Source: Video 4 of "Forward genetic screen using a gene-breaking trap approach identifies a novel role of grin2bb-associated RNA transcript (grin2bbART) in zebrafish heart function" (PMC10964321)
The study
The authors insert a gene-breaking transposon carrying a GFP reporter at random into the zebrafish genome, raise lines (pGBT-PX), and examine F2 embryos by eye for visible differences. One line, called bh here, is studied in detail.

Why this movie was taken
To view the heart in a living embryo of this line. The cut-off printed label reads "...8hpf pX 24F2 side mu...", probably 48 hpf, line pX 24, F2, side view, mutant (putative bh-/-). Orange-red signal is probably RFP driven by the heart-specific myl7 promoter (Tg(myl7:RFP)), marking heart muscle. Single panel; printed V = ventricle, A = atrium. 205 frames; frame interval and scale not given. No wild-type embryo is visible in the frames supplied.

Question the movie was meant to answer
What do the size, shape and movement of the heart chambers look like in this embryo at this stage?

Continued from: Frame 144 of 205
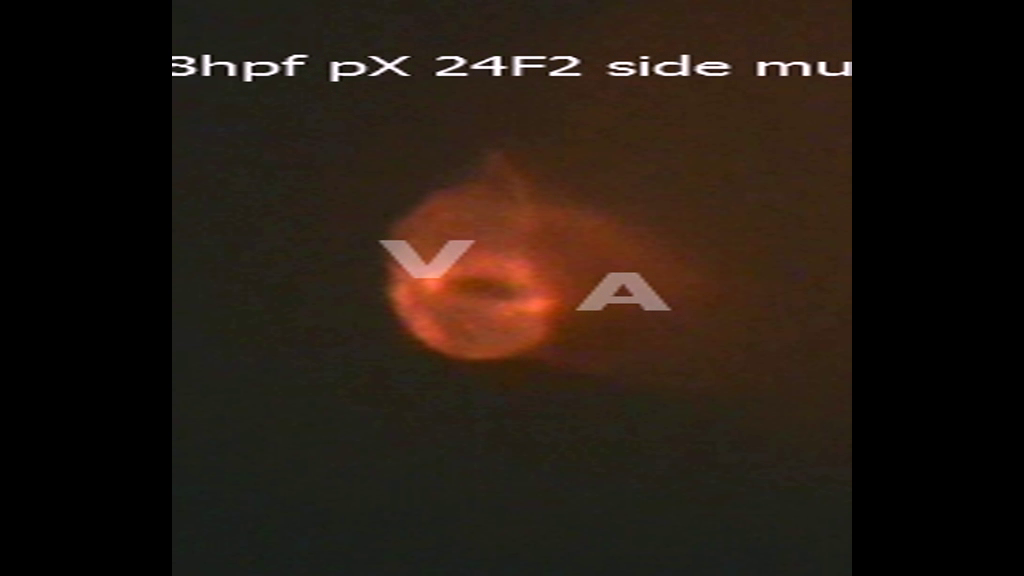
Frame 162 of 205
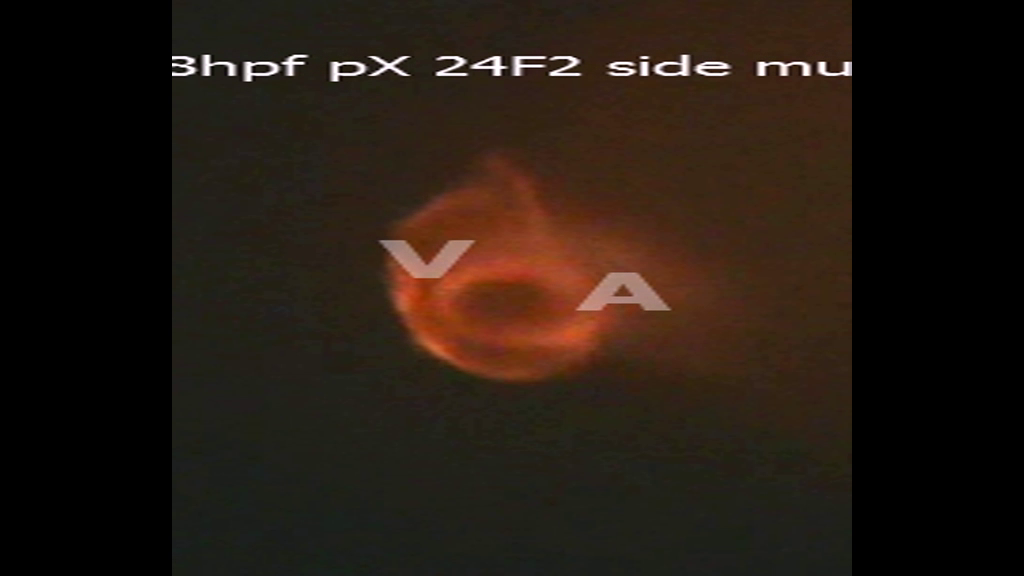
The ventricle finishes contracting, relaxes slowly, then is abruptly filled again. Its lower wall is highest around frame 147 and creeps outward to 159, while the free wall moves inward until about 152 and then edges back, so early relaxation again includes rocking. Between 159 and 162 the lower curve and atrial end spring outward, the free wall shifts out only slightly, and the labelled muscle below the outflow peak thins to a rim. The atrial glow, broad and arched through 159, draws in beside the ventricle, consistent with an atrial push.

This jump comes about 28 frames after the last, so my split into long and short cycles was too neat: the interval may vary continuously. The variation still lies mainly in the rest before filling, pointing to pacemaker timing. The oval is also intermediate in size when the jump comes, as an intermediate rest should leave it.

The oval thickens a little as ejection ends, but most of its opening comes during the rest and the jump, with a complete ring. That order suits a canal opening into a relaxed ventricle as well as unfolding wall; its identity remains unresolved.

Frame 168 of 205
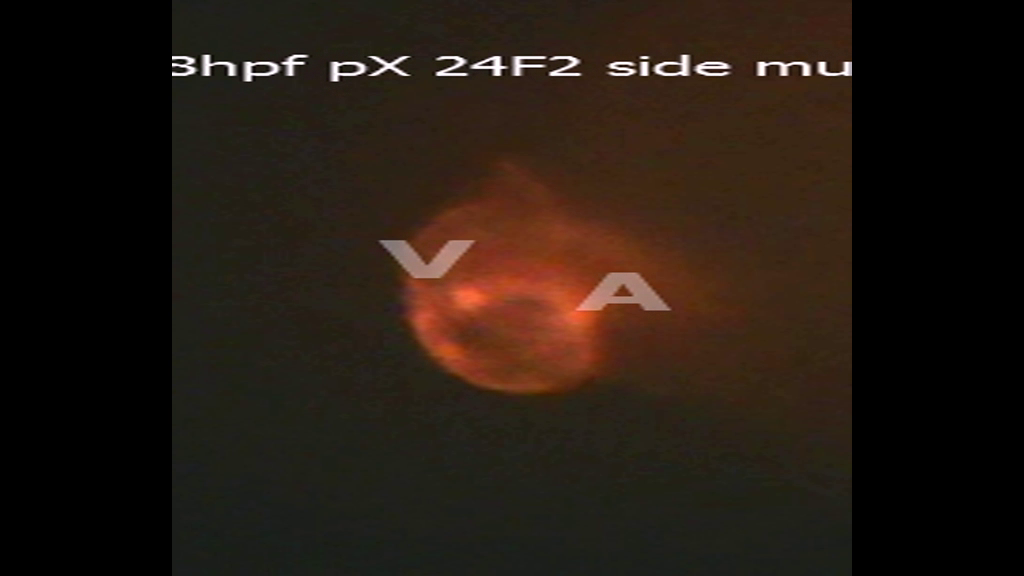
The ventricle takes its last filling, then begins to contract. Until about frame 164–165 its lower curve drops and its atrial end extends, but the free wall is already moving toward the atrium. Late filling therefore includes a shift of the whole chamber, perhaps because the shortening atrium tugs on it. From 166 the atrial end pulls in while the free wall keeps moving inward, so the ventricle narrows from both sides and its labelled muscle brightens. The lower curve has barely risen, which suggests an early stage of shortening. The free wall is thus more mobile than I described at frame 144.

The atrial glow spreads outward from about 165, probably as the atrium relaxes. Contraction starts about 27–28 frames after the last, again roughly five behind rapid filling, which supports variable pacemaker timing with steady conduction.

The oval's lower lip merges into the dim crescent by 165, leaving one space under a bright arch. This repeats the earlier beats and still fits either folding or rotating wall or a canal closing as the atrium empties.

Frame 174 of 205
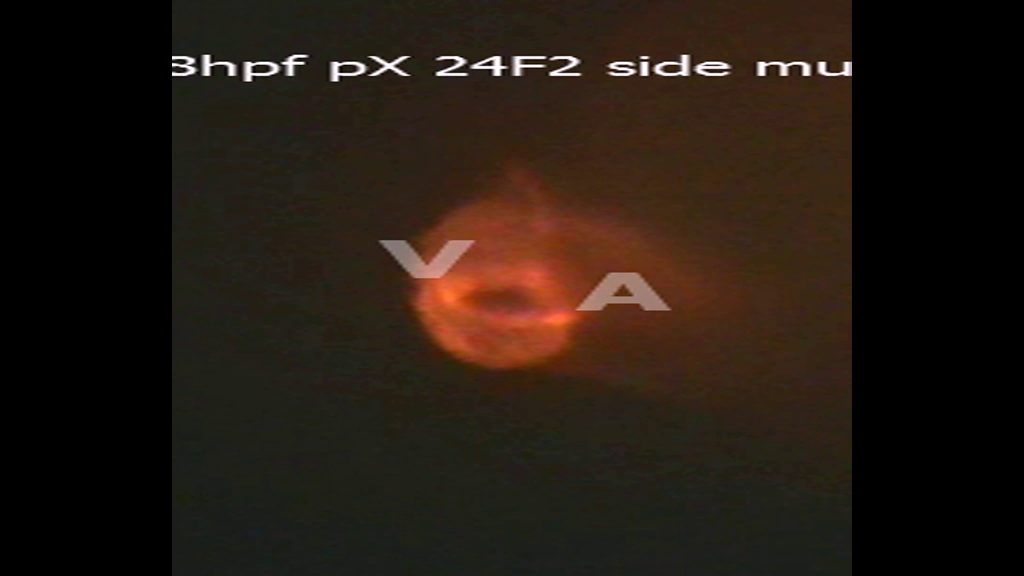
The ventricle carries its contraction most of the way through, probably driving blood toward the outflow tract, though ejection itself is not visible. Its atrial end draws in first, mostly by frame 172, while the lower curve keeps rising to 174 and the free wall edges inward only late. Shortening is therefore staggered around the chamber, from activation order, rocking or both. The labelled cardiomyocytes brighten over the whole face as they shorten and crowd together.

The dim crescent beside the free wall fills in as the chamber shrinks, as an emptying lumen should, while a slit beneath the upper arch darkens. Its lower lip sharpens first at the atrial end, then extends across. This partly revives my frame 24 view that the two spaces differ: the slit is probably outside the main lumen, edged by wall that buckles or rotates into profile.

The atrial glow stays broad, with a faint lower margin now discernible, consistent with a refilling atrium.

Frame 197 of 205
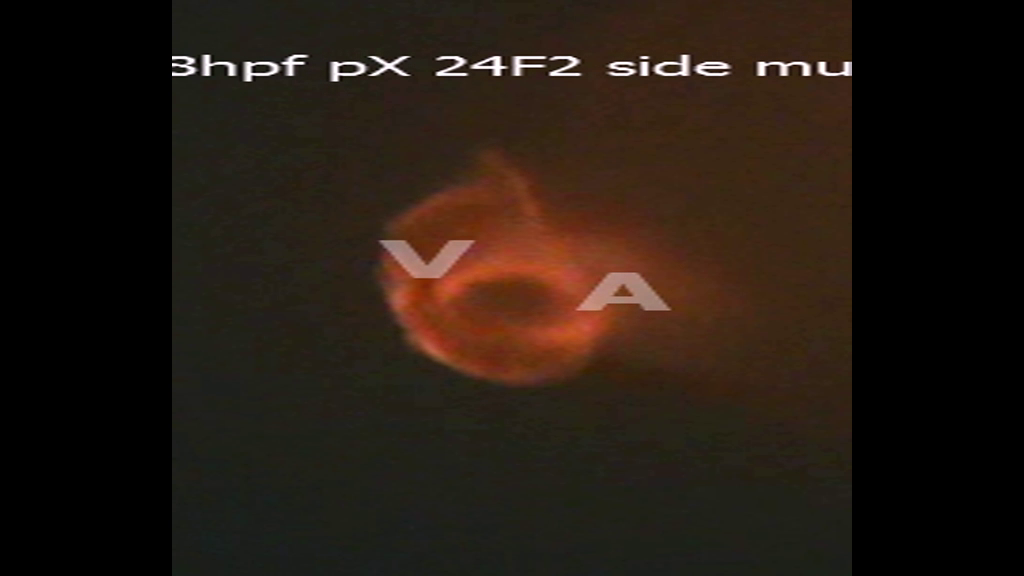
The ventricle ends its contraction, rests for a long time, then is abruptly filled. The free wall is furthest in around frames 178–179 and slides outward through 193, while the lower wall and atrial end creep outward only slightly. The chamber therefore widens slowly during the rest, and this accounts for almost half of its total widening, the largest share of any beat. Elastic recoil and passive inflow probably have more time to act here; in normal embryos too, ventricular suction fills the ventricle before the atrium contracts (PMC2773122). By 197 all three walls have sprung outward, and the labelled muscle below the outflow peak has thinned to a rim around a dim interior. The atrial glow, broad through 193, gathers beside the ventricle, again fitting an atrial push.

This jump comes about 35 frames after the last, the longest interval seen. The rest before filling accounts for most of it, consistent with variable pacemaker timing.

The oval opens steadily during the rest, then becomes rounder as the crescent widens too. This weakens my last suggestion that it lies outside the main lumen, since filling should compress an outside gap; rotation could still open it in view.

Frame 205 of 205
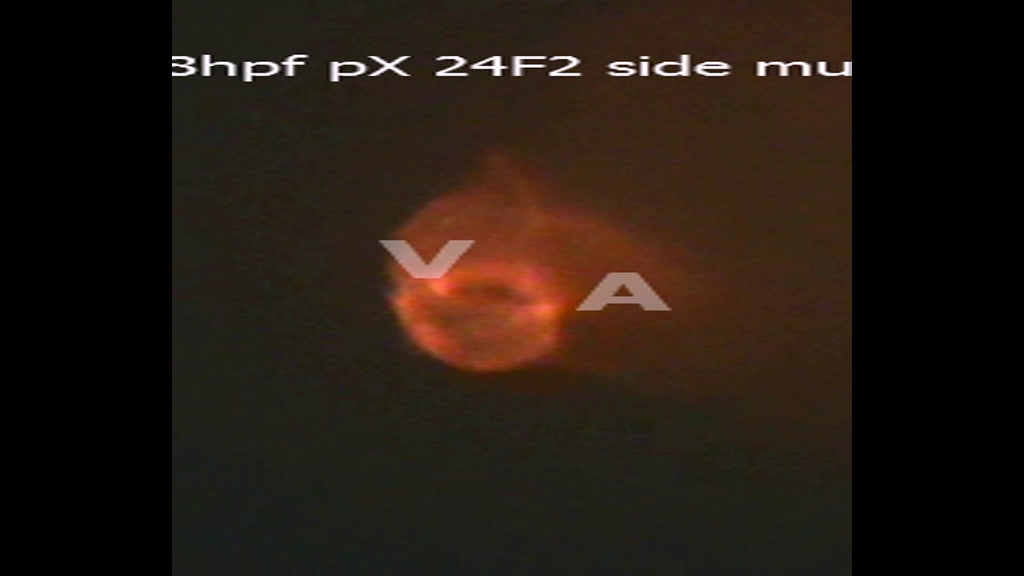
The ventricle takes its last filling, then contracts. Until about frame 200 its lower curve drops and its atrial end stays extended, while the free wall shifts toward the atrium, again as if the shortening atrium tugs on it. From 201 the atrial end pulls in and the lower wall rises, and by 205 the labelled cardiomyocytes are crowded into a smaller, brighter shell. The free wall swings slightly back out, so rocking reverses with the beat. The atrial glow spreads into a broad arch, probably refilling.

Contraction starts about 35 frames after the last, a few frames behind rapid filling. All seven contractions follow filling, though intervals vary from about 23 to 35 frames. Longer rests have left the oval more open at the next jump, which suggests that the pacing really is irregular. This putative mutant's heart therefore keeps alternating chambers with uneven timing; chamber size, flow and bh's role need wild-type comparison.

The oval's lip merges, then a slit reopens, as in every beat. Folding wall, rotation and an obliquely seen canal all remain possible.

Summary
The zebrafish embryonic heart moves blood by contracting its chambers in sequence. In other embryos, an inflow pacemaker excites the atrium, conduction slows at the atrioventricular canal, and the ventricle then contracts. This putative bh mutant keeps that order. The ventricle springs outward around frames 21–24, 51–55, 76–79, 99–101, 130–134, 159–162 and 193–197, its labelled muscle stretching into a thin rim. The atrial glow gathers beside the ventricle at each jump, so atrial contraction probably drives this filling. The ventricle then contracts from about frames 26, 60, 83, 105, 139, 166 and 201, its muscle brightening as cardiomyocytes shorten and crowd together, while the atrial glow spreads as that chamber probably refills. Between beats the ventricle also widens slowly, giving about a tenth of the total widening in the shortest rest and almost half in the longest, probably by recoil and passive inflow, with some rocking. Beats come about 23–35 frames apart, and most of the variation lies in this rest, so pacing is probably irregular. Blood flow is never visible.

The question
The movie answers partly. The ventricle is a compact, rounded chamber with a narrow outflow peak, widely rimmed when filled (frames 55, 101, 162) and smaller and brighter during contraction (1, 205). Its visible width falls by about 30% on each of the six complete beats, whatever the interval, with its atrial end moving most. The atrium is a broad, blurred glow that narrows toward the ventricle during filling (55, 162) and spreads into an arch during ventricular contraction (112, 205), so it probably beats in alternation. Its size and wall shape cannot be read. Two companion movies labelled normal, same line and 48 hpf, also show alternating chambers, but with steady cycles of about 14–15 and 17–19 frames. If all were filmed at one frame rate, this heart is slower as well as irregular; that rate, the scale and the genotype are not given. One embryo cannot show that bh loss is the cause, and chamber size cannot be compared.

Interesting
1. Cycle length varies, while contraction starts roughly five frames after rapid filling. This could mean unstable pacemaker firing with intact atrioventricular conduction. Dropped frames are an unlikely cause: after short rests the oval is only about half as open at the next jump, and the normal movies are steady. Confidence is moderate for the irregularity, low for its cause. Timed high-speed imaging or calcium mapping in mutants and siblings would test it.

2. The ventricle shortens unevenly: its atrial end travels far, while the wall below the outflow peak moves little during contraction. Activation order, tethering or whole-heart rocking could explain this. I am fairly sure of the pattern, but not of its cause. Light-sheet tracking of individual cardiomyocytes, with voltage imaging, would separate these.

3. An unlabelled oval opens through the rest within a muscle ring, is widest at rapid filling (55, 101, 162), closes as contraction starts, and returns as a slit (1, 205). A similar oval does this in the normal embryo with a similar view of the heart, so it is probably ordinary anatomy rather than a mutant defect. It could be folded or rotating wall, inner curvature, or an obliquely seen canal. The cycle is clear, but its identity is uncertain. Three-dimensional imaging with endocardial and blood-cell reporters would resolve it.

